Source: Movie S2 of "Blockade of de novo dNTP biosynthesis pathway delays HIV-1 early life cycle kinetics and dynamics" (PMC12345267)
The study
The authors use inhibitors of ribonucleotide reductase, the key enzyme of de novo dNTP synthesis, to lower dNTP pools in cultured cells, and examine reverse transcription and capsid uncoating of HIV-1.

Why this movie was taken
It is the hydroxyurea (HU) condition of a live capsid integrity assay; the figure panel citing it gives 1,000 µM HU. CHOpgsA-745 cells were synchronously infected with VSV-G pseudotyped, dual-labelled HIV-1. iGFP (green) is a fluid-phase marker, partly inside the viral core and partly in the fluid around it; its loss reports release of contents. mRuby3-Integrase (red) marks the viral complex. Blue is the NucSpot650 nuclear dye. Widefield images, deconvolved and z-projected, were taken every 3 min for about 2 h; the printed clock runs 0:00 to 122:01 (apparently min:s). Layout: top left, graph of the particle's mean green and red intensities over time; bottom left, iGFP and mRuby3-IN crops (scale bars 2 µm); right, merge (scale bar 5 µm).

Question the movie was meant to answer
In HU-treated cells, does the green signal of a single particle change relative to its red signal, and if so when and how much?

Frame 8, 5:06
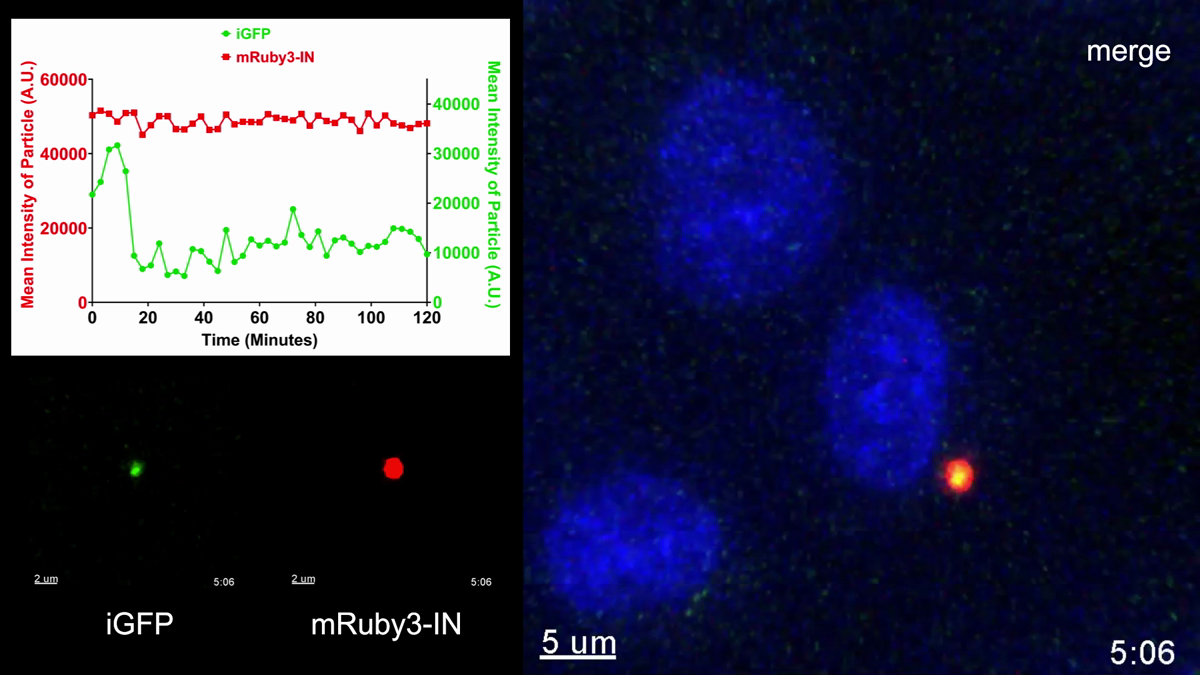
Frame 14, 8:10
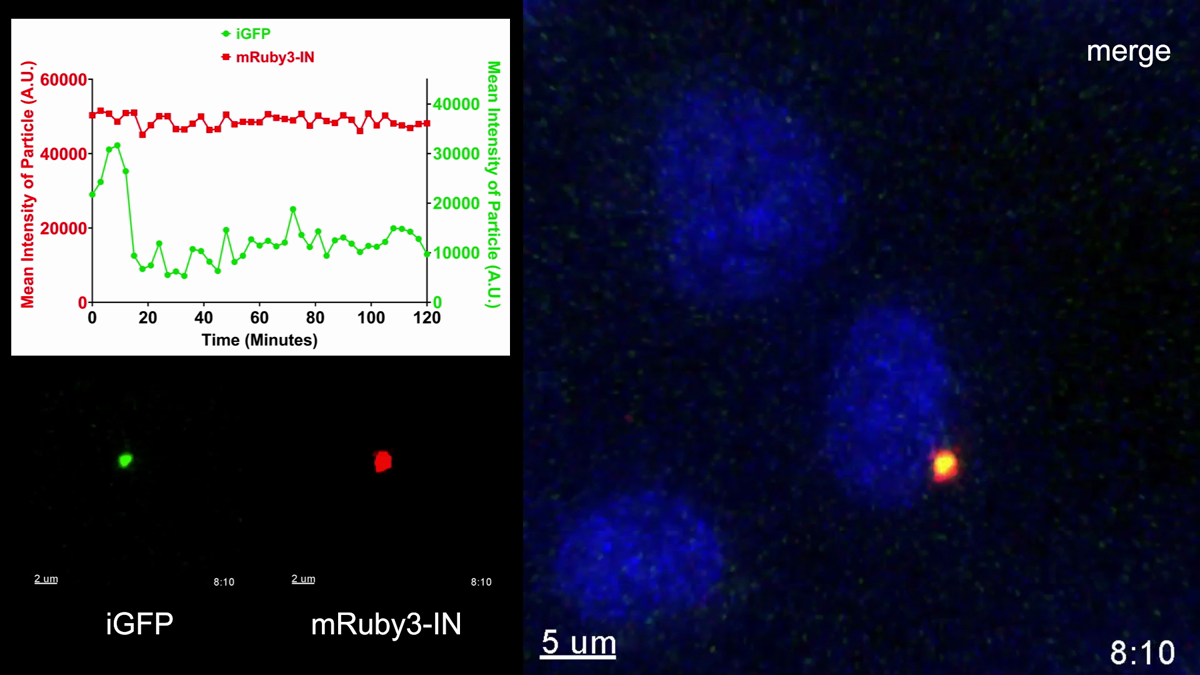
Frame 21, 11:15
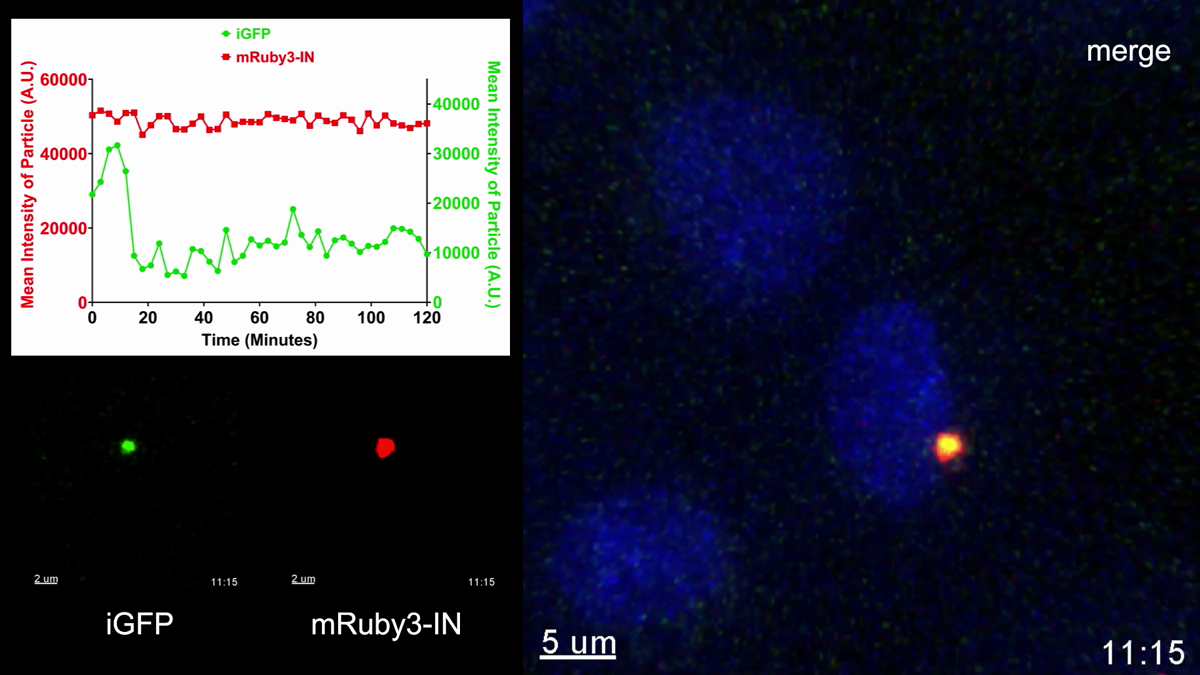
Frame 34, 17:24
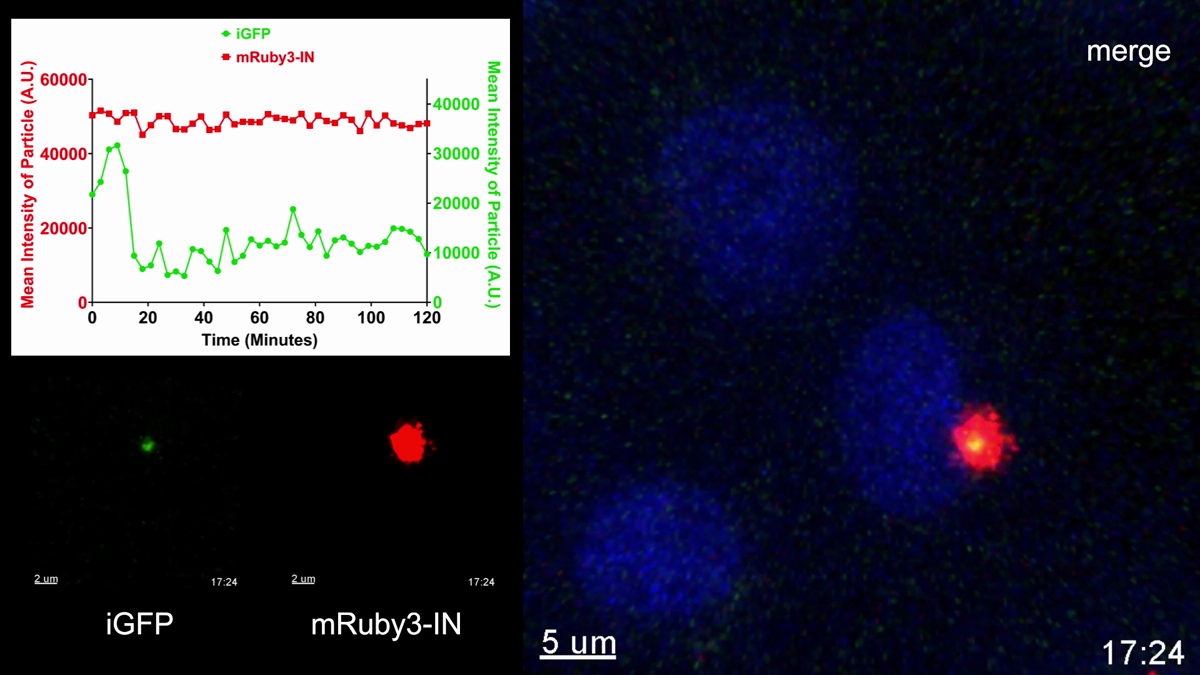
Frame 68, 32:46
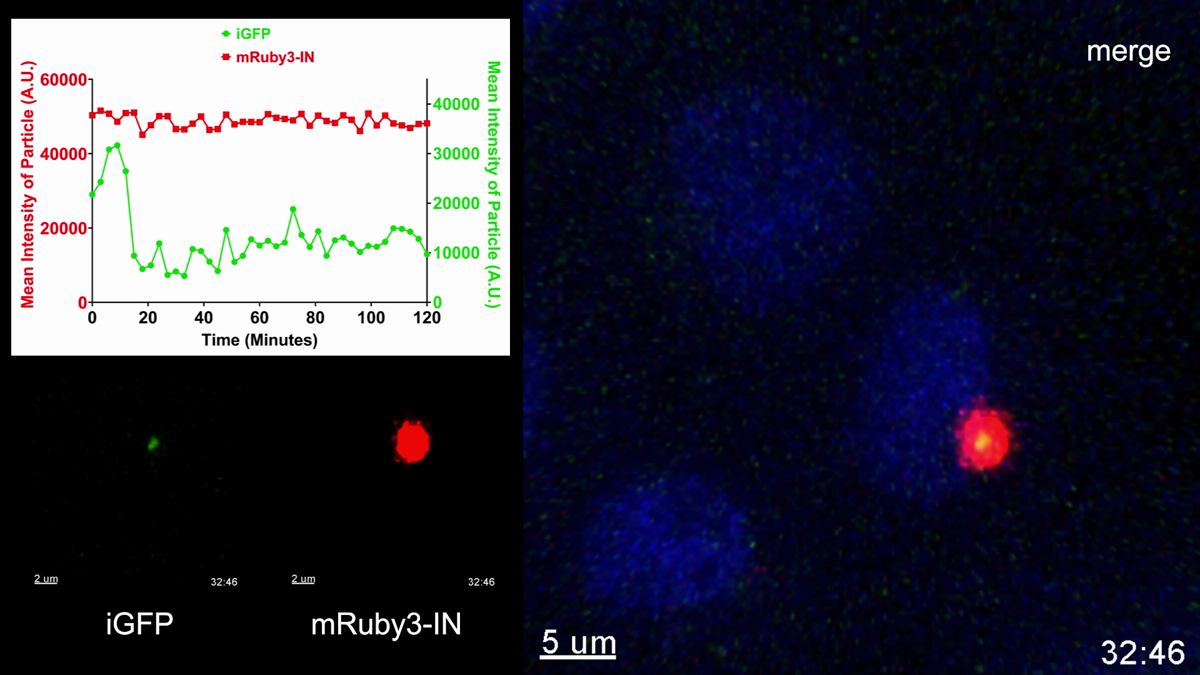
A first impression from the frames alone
The integrase-marked complex enlarges abruptly in the same 3 min interval in which it loses iGFP. Frames: between 11:15 and 14:19 the mRuby3-IN spot goes from about 1.9 to 3.2 µm wide, then reaches about 4 µm by 29:42, while the iGFP focus dims without widening. The spot gains a fringe of fine specks and shifts about 1.5 µm relative to the nucleus. Mean mRuby3-IN stays flat on the graph, so summed mRuby3-IN probably rose several-fold. Established: fusion or capsid opening cannot create mRuby3. Inference: the small double-labelled particle may have met a large integrase-rich cluster, for example in a shared perinuclear endosome, or tracking may have passed to a neighbouring object. In either case the iGFP step may not be a simple fusion of one virion. A change of depth is a serious rival, because the nuclei also lose texture between about 8 and 17 min.

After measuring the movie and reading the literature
Viral red spot swells at claimed fusion step
In the one movie chosen to show HIV fusing in a hydroxyurea-treated cell, the red integrase spot of the tracked particle covers almost three and then four times its former area around the plotted green loss, and from then on the plotted green trace no longer follows the particle shown, so this example is a weak illustration of a single virus fusing.

The capsid integrity assay takes a sharp fall of iGFP beside steady mRuby3-integrase as fusion of one virion, and the leftover green as an intact core. Movie S2 is the paper's hydroxyurea example.

The observation is real for this one particle. Its red spot contracts from 2.4 to 2.0 µm across by 11:15, then covers 2.8 times that area at 14:19 and 3.8 times at 17:24, peaks at 4.2 µm and slowly shrinks. Six display thresholds agree. None of the three other movies shows it. Green stays a narrow focus. The displayed green falls by 38% as red widens, but the graph places most of its fall one point later.

The cause is untested, because raw stacks are needed. Defocus is unlikely: blur strong enough to widen red would double the width of green, which does not change, and nuclear edges stay nearly as sharp. Red is flat-topped, so the claimed rise in summed red cannot be measured and the flat plotted mean does not show that the complex was unchanged. Arrival of a bright integrase-rich cluster is my leading explanation at about 40%; saturation or deconvolution spread follows at about 30%. Against a merger, no approaching object is visible, and green is off-centre only briefly and slightly.

Checking the graph gave a second result. In Movie S3 the plotted green follows the displayed particle point by point (Spearman 0.96, 28 points). In Movie S2, after the step, it does not (-0.12 raw, 0.11 detrended, 36 points), though both show the large fall. From 0:00 to 17-27 min the plot drops to 0.41 and the displayed total only to 0.89. Averaging over a growing red mask would give 0.46, but that model falls one point too early and fails after detrending, so I hold it at about 35%. A smaller range of displayed green in S2 also weakens the comparison. Against the 8-11 min maximum, displayed green does roughly halve, so a real green loss remains.

The paper prints the small and large spots in Fig. 5a without comment in the Results or legends I read, and does not define the mask. The nearest paper opened, PMC3739801, reports a pH-sensitive core label brightening at content loss, not a spot enlarging; endosomal clusters are known.

This is one example among at least 30 pooled events in Fig. 5, so it does not overturn the paper's conclusion. It makes this trace a poor illustration of single-virion fusion.

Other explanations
1. Raw saturation or deconvolution spread of an over-bright object, with no new material (about 30%). For: flat-topped red; plotted mean varies by 3.2% (CV) while area changes 4.4-fold; speckled fringe. A hidden peak 10 times the displayed level, blurred by sigma 12 px, would reach 2707 px, as seen. Against: something must still trigger it, and background noise does not step.

2. Defocus or depth change (about 12%). For: projected, deconvolved images; hidden clipping lets blur enlarge red. Against: the same 12 px blur would take green half-width from 0.52 to 1.09 µm, but it stays near 0.5; upper-nucleus edge width is 11.7 px at 11:15, 12.5 at 14:19, 9.9 at 17:24, while 3 px of added blur gives 14.3. The slight rise at 14:19 is noted. The nuclear 'loss of texture' accompanies dimming.

3. Tracker passing to another object (about 13%). For: about 1.7 µm image shift at the step; after it the plot stops following the displayed particle. Against: earlier steps are of similar length, and only one green focus is seen before and after.

4. Fusion-linked brightening of the red core label (about 5%). Known for pH-sensitive YFP-Vpr (PMC3739801). Against: mRuby3 is far less pH-sensitive (established knowledge) and 0 of 3 other movies show a jump.

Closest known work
Nearest opened: PMC3739801: content release coincides with gain of a second core label, YFP-Vpr, through pH rise, tracked as mean intensity after thresholding; partial iGFP retention attributed to incomplete maturation. Same: content loss and a rise in the other label together. Differs: a pH-sensitive label and no spot enlargement reported in the passages read.
PMC10832047 (opened): large double-labelled cytosolic foci called likely unfused pseudoviruses trapped in endosomes. Same kind of bright body; no growth during an event.
PMC5977268 (opened): review of the assay; incomplete release not linked to productive entry.
PMC7360574 (search opening only): nuclear speckle accumulation; a poor match.
What is left as new: only this one example, a red spot enlarging around the content-loss step, and the mismatch of its published trace. Six searches returned no report of it.

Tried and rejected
Persistent off-centre green as evidence of merger: withdrawn, later offsets overlap early ones. Mask growth as the probable main cause of the plotted drop: lowered, because timing is one point off and detrended correlation after the step is null. One-point lag between graph and movie: not supported, since S3 fits only at lag 0. Defocus: green would have doubled in width. Global gain change: background noise steady. Splicing: regular repeats only. Approaching second object: none seen. Summed red: clipped, abandoned.

